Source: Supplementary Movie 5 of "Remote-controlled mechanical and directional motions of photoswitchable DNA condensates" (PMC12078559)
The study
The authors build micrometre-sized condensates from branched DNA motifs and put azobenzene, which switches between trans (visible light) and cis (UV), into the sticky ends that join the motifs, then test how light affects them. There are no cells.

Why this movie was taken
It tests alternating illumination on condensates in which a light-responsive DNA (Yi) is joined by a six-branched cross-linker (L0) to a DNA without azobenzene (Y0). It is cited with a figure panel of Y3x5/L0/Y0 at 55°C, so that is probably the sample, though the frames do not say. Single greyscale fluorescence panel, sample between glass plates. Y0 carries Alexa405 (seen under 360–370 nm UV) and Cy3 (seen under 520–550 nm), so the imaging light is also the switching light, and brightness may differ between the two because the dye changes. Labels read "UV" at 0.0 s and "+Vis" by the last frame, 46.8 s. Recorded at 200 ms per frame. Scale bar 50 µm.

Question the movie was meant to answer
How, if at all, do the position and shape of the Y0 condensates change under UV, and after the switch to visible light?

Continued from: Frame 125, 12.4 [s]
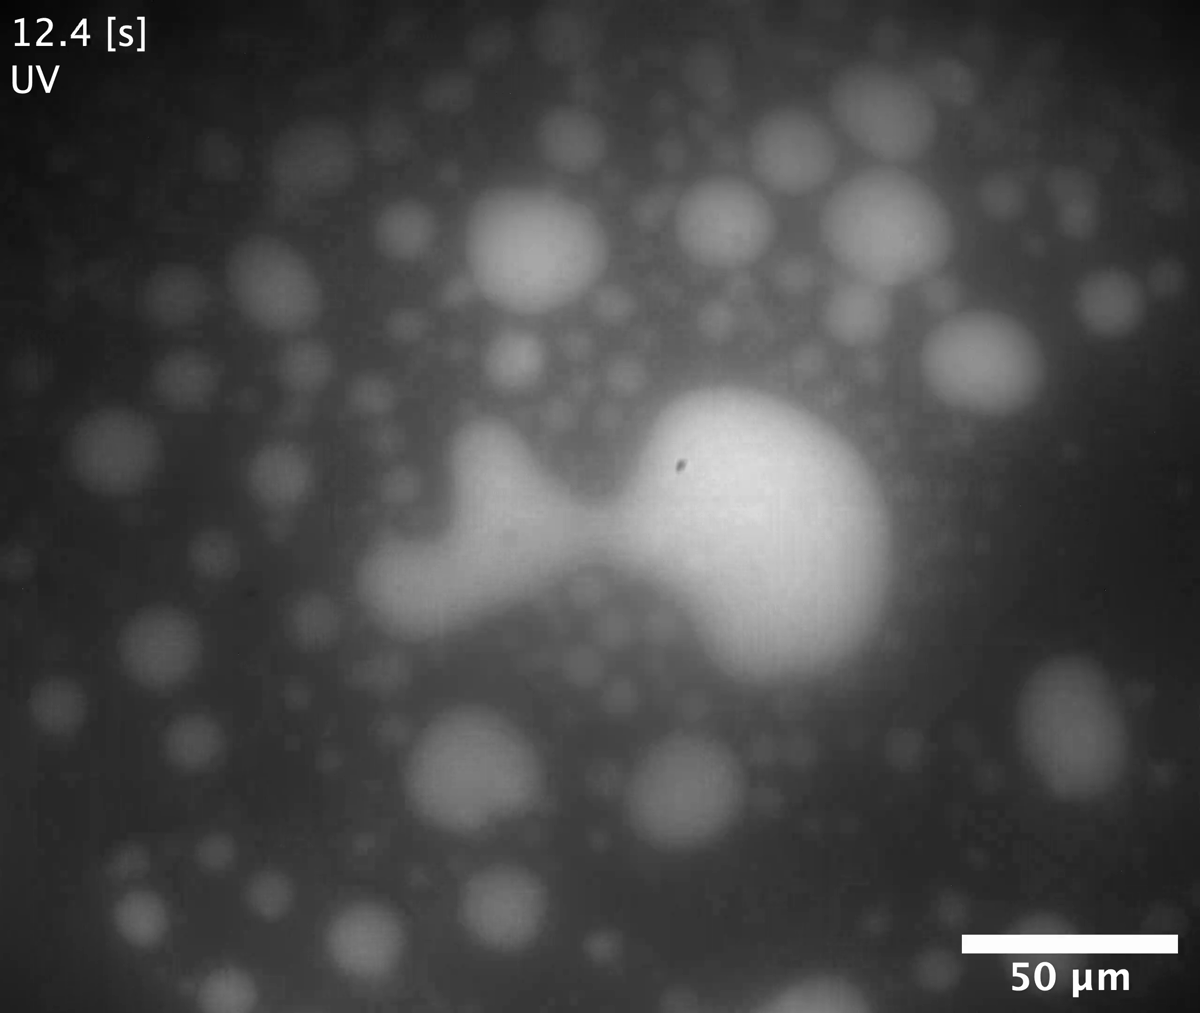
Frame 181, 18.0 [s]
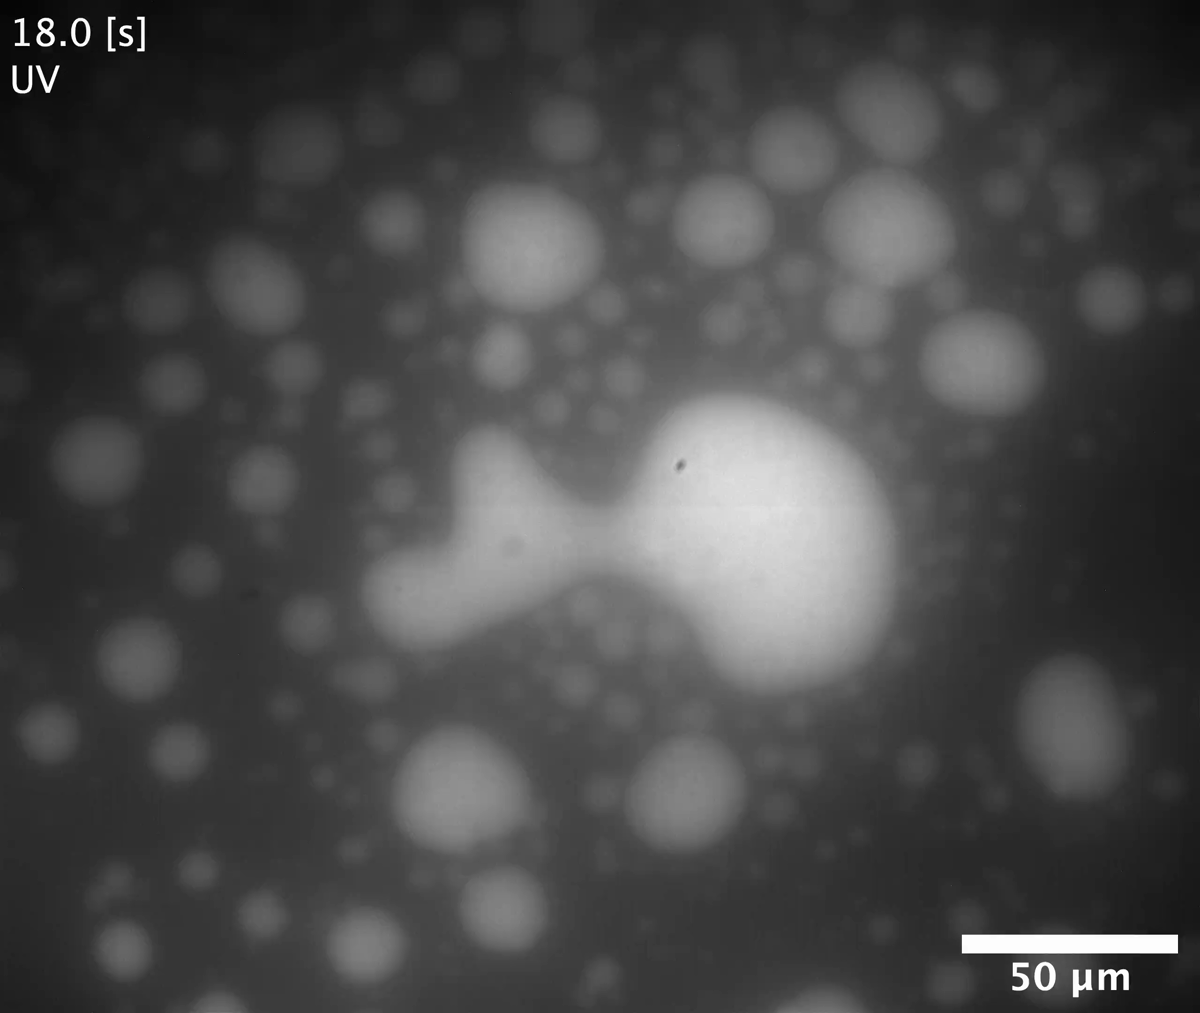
The UV-softened Yi body probably still creeps toward the left and lower left, at about half its earlier speed. Y0 droplets on the left and lower left flanks travel roughly 4–8 µm in 5.6 s, upper left ones drift out by 3–5 µm, and the main right-hand droplets have essentially stopped. Two lower droplets barely move while a larger neighbour above slides about 5–6 µm toward them, so they are probably held by the glass or lie at another depth.

The large Y0 body slides as one piece, by about 2 µm toward the lower droplets. Its two lobes move together and its length stays near 124 µm, as it has throughout UV, while its neck thickens slightly, from about 14 to 16 µm. Y0's surface tension may thus be filling the neck, as in a slow, incomplete fusion, but it is not yet pulling the lobes together; the surrounding outward flow could be opposing that.

The dye signal rises and falls several times here under UV, so the dip at 12.4 s was probably flicker, not the start of visible light.

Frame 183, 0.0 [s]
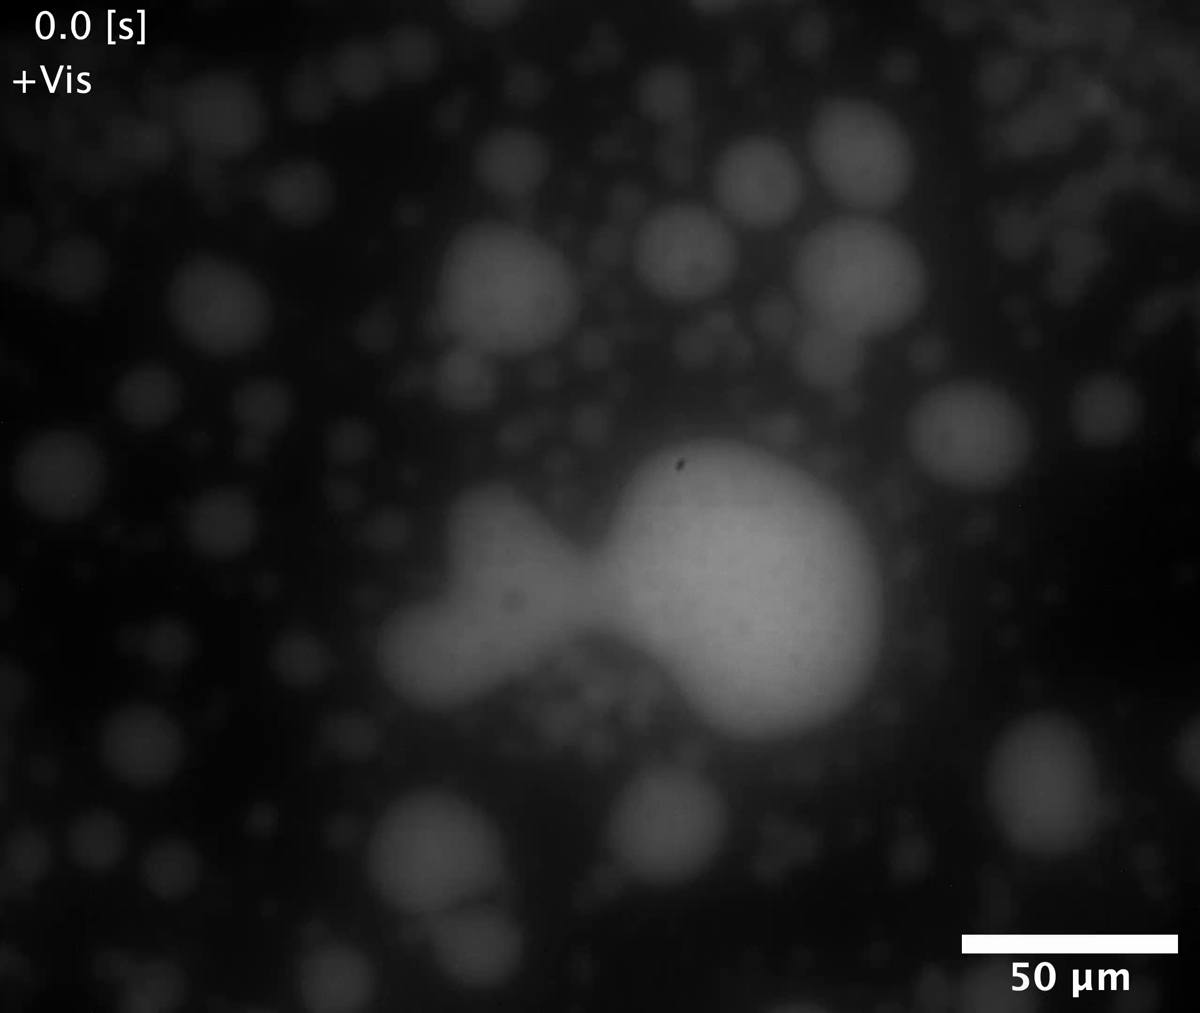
The Y0 droplets now sit in a new arrangement as the visible phase opens, but light-restored Yi bonds probably did not cause it. The clock restarts at zero, so the shifts accumulated over late UV and an unrecorded gap. Most droplets, including the large body, share a displacement of about 8–13 µm, which could be stage or sample drift as well as flow.

Relative to the broad lobe, upper-left droplets lie up to about 25 µm further out, suggesting that softened Yi kept spreading. One right-flank droplet travels about 15 µm along that flank, so flow there had not ended. Two lower droplets have moved closer and now overlap in view without clear fusion, and small droplets below the neck have bunched together.

Y0 has been reshaped more in this gap than in the 18 s of recorded UV. The large body is shorter by about 6–7 µm and its neck a little thicker, and the oval droplets on the right and upper left are rounder, falling from about 1.35 to 1.2 times longer than wide. Surface tension probably won once the stretching flow had weakened, although the change of dye may shift the apparent edges slightly. The dimming coincides with the lighting and probable dye change, so it does not show Y0 dissolving.

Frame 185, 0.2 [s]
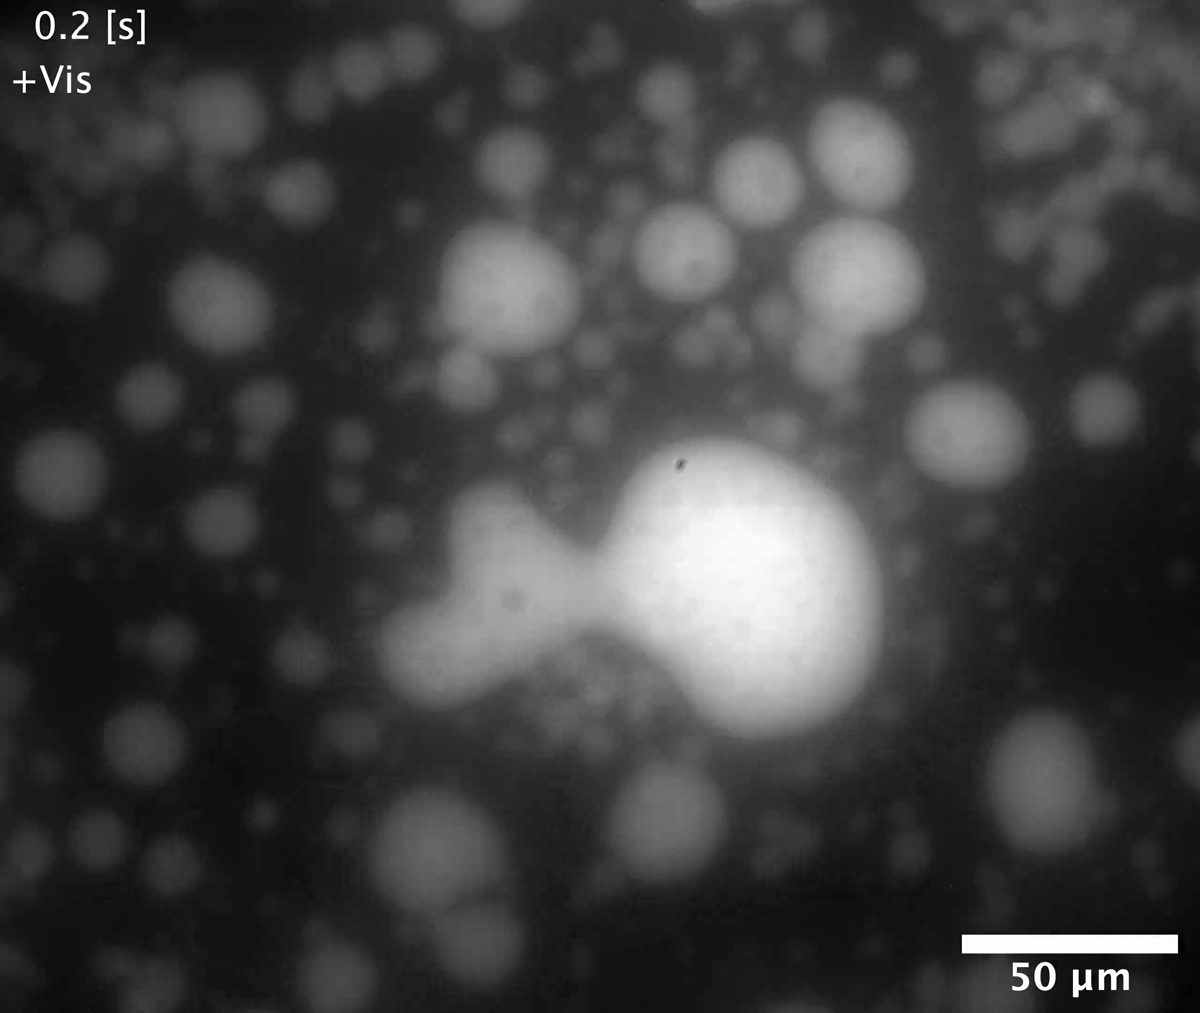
The visible light has probably only now reached full strength, and the Y0 droplets show the first trace of a mechanical response. The dye signal climbs sharply in 0.2 s in droplets and in the gaps between them alike, as it did at the start of UV. Brighter illumination explains that; Y0 condensing would have darkened the gaps. The small droplets and the clustered material at upper right that are now clearer are therefore probably revealed, not newly formed.

Left-flank droplets sit roughly 0.2–0.6 µm further in, right-flank ones shift inward by about as much, and the lowest ones rise by up to about 1 µm, while the large body stays put. Each shift is near the detection limit, but they point inward from all these sides and grow toward the margin, which brighter edges would not produce. This opposes the UV spreading and could mean that azobenzene returning to trans is restoring Yi's bonds and drawing its network together. The large body keeps its neck and forked lobe, with no fusion or splitting.

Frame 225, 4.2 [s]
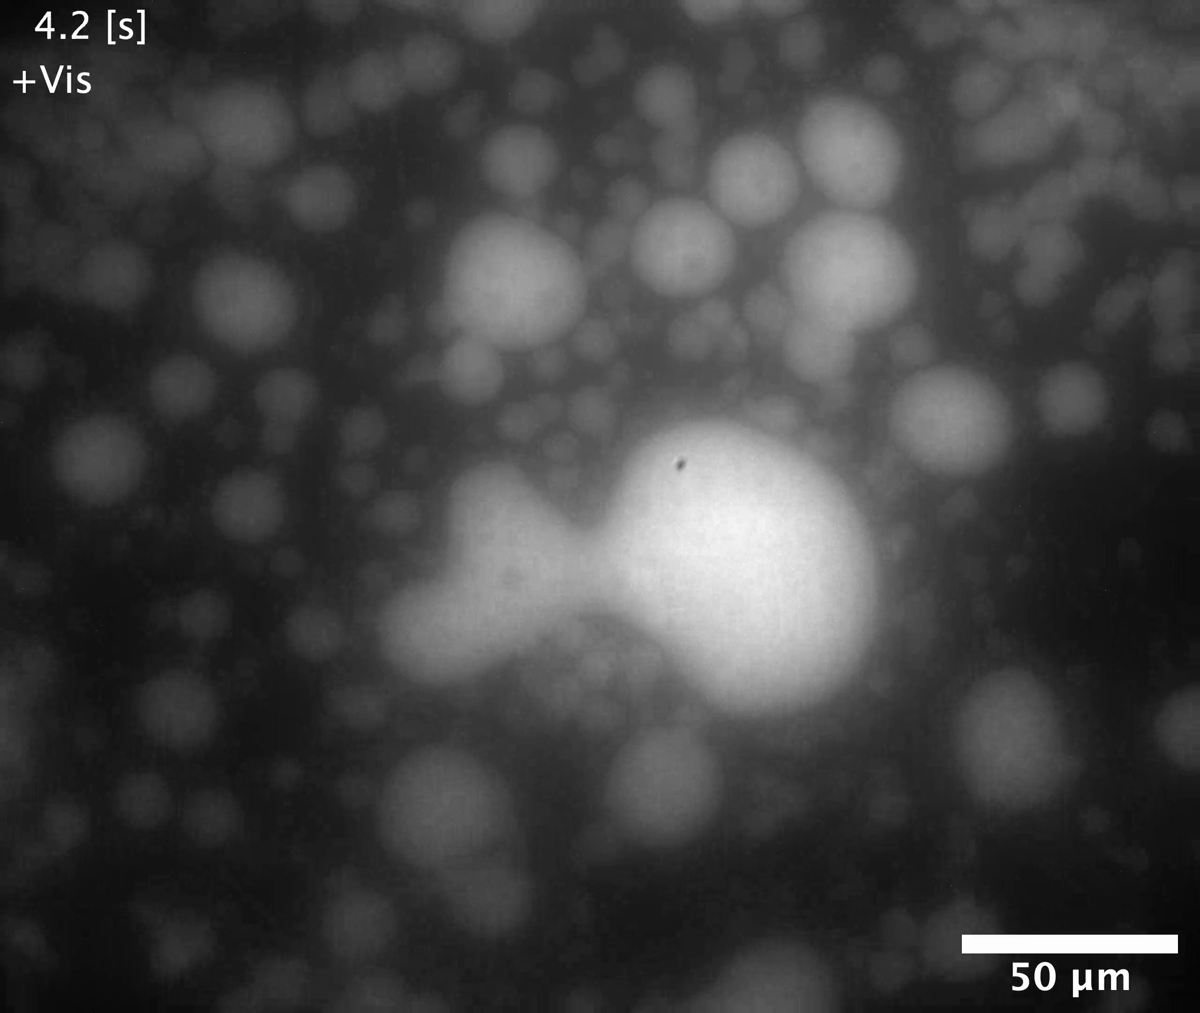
The visible light is probably restoring Yi's sticky-end bonds, so its body pulls together and carries the embedded Y0 droplets inward. The left and right flanks converge by about 5–10 µm in 4 s, and lower flank droplets move about 11–14 µm, at a nearly steady pace. The upper left cluster also moves in, whereas the large upper droplets shift only about 2 µm, so flow converges just above the large body. Opposite directions rule out drift as the sole cause, though some drift may add to the large body's 4–5 µm shift.

The slight inward motion at 0.2 s was therefore probably real. Yi must still be fluid: restored cohesion likely raises its surface tension and retracts it, rather than freezing it. Outer droplets blur, as expected if Yi thickens and lifts them from focus. Reversal with illumination weakens simple heating-driven convection, but does not exclude it.

Y0 is a passenger: the neck and forked lobe persist, with no clear fusion or splitting.

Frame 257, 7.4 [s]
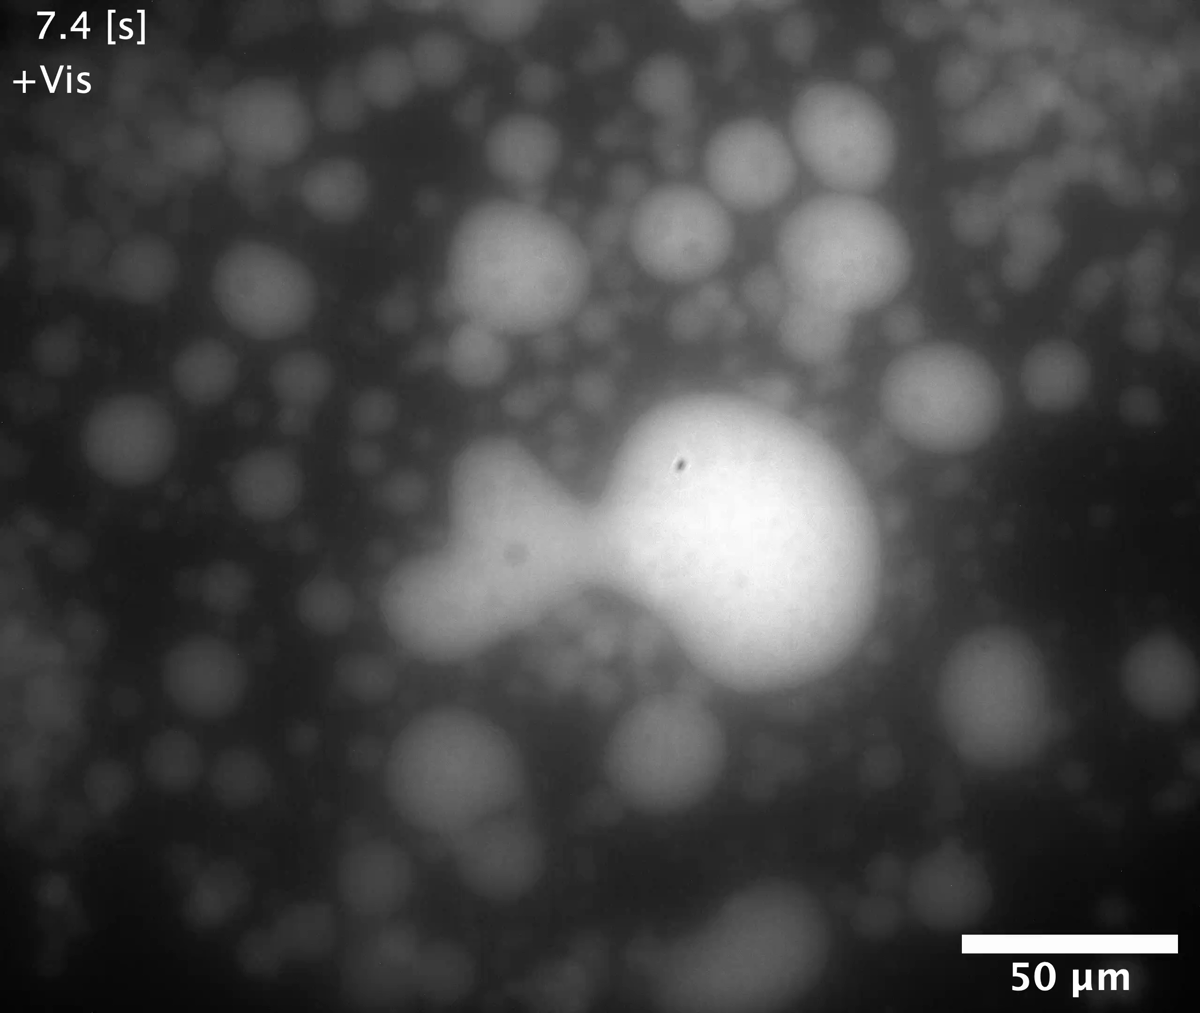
The Yi body probably keeps contracting as visible light restores its sticky-end bonds, and it still flows enough to carry the Y0 droplets. The left flank moves in by about 5–7 µm and right-flank droplets by about 2–6 µm in 3.2 s, while the lowest droplets rise about 8–14 µm. The pace is steady, with no sign yet that Yi is gelling or has reached a compact shape.

The large Y0 body now shifts about 6 µm toward the upper droplets, which themselves move about 3–4 µm the same way. The convergence point therefore no longer lies just above the large body as I noted; it is moving, or drift of the whole sample is added. Gaps to the neighbours above and below still narrow by about 2–3 µm, which drift cannot explain.

Y0's own bonds hold: the neck and fork persist, the overlapping lower pair stays unfused, and one upper-left droplet turns slightly oval, probably from viscous squeezing. Outer droplets do not blur further, so the evidence for Yi thickening remains weak.

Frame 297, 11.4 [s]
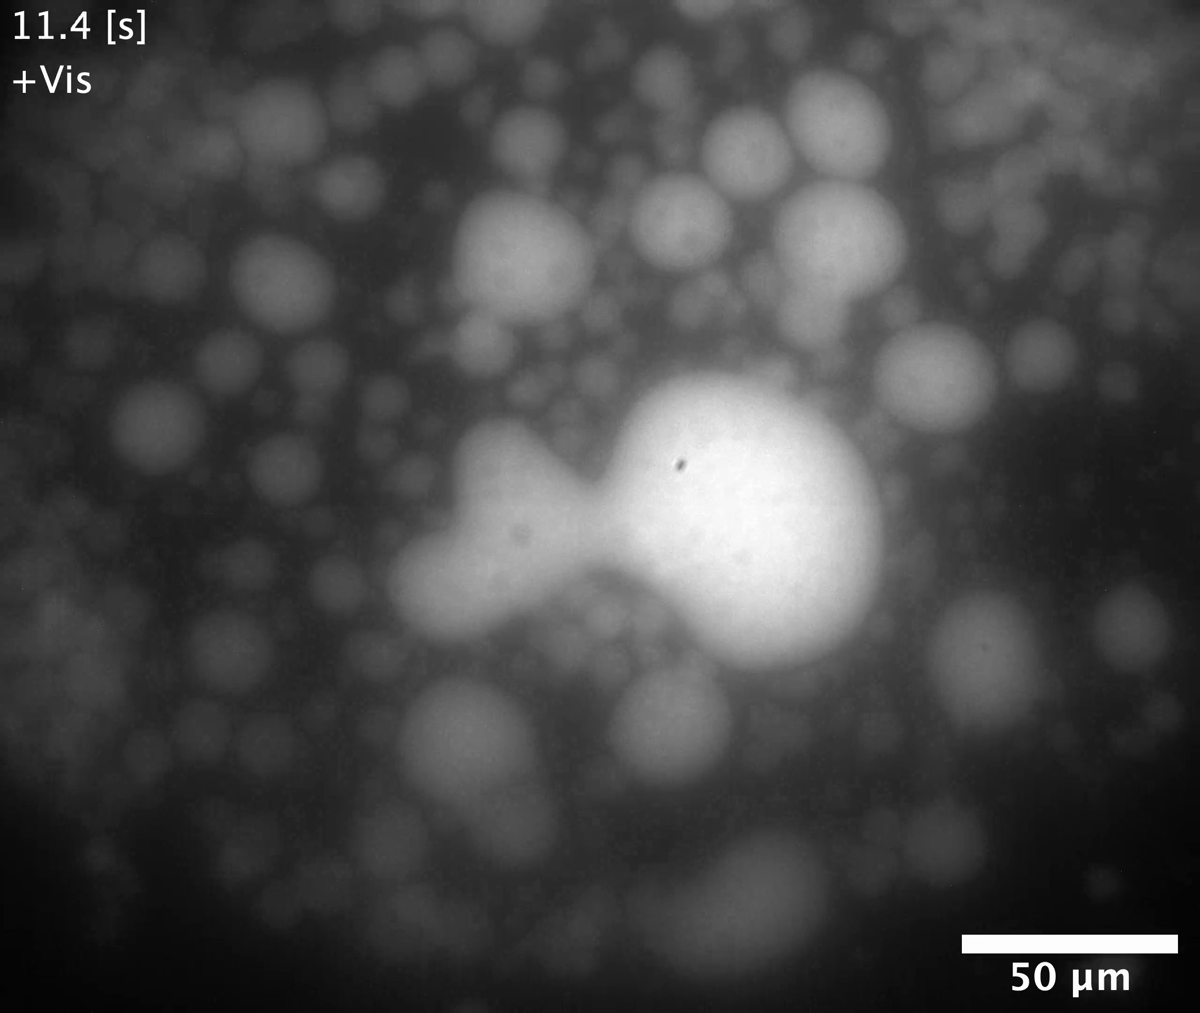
The Yi body is probably still contracting as its restored sticky-end bonds pull it together, and it remains fluid enough to carry the Y0 droplets. The left flank moves inward about 4-7 µm in 4 s, the outermost right droplet about 6 µm, and droplets nearer the middle less, as expected for inclusions in a shrinking fluid. Lower droplets rise 7-11 µm, the large body about 5 µm and the upper droplets 2-4 µm, so vertical gaps close even though some upward drift may be shared by all. The field shrinks at the same rate in both directions, but that rate falls for the first time, from about 1.4 to 1.0% per second. This easing could mean that Yi is moving toward a compact shape; a uniform, gradual slowing gives no sign that it is gelling.

The faint haze at lower left retreats with its droplets, and several outer droplets dim and blur further. This strengthens the case, weak in my last note, that Yi is thickening and lifting them from focus.

Y0 still holds together: the neck and fork persist, and the large body is about 2 µm shorter. The lower pair overlaps more but stays distinguishable, so crowding has not yet clearly produced fusion.

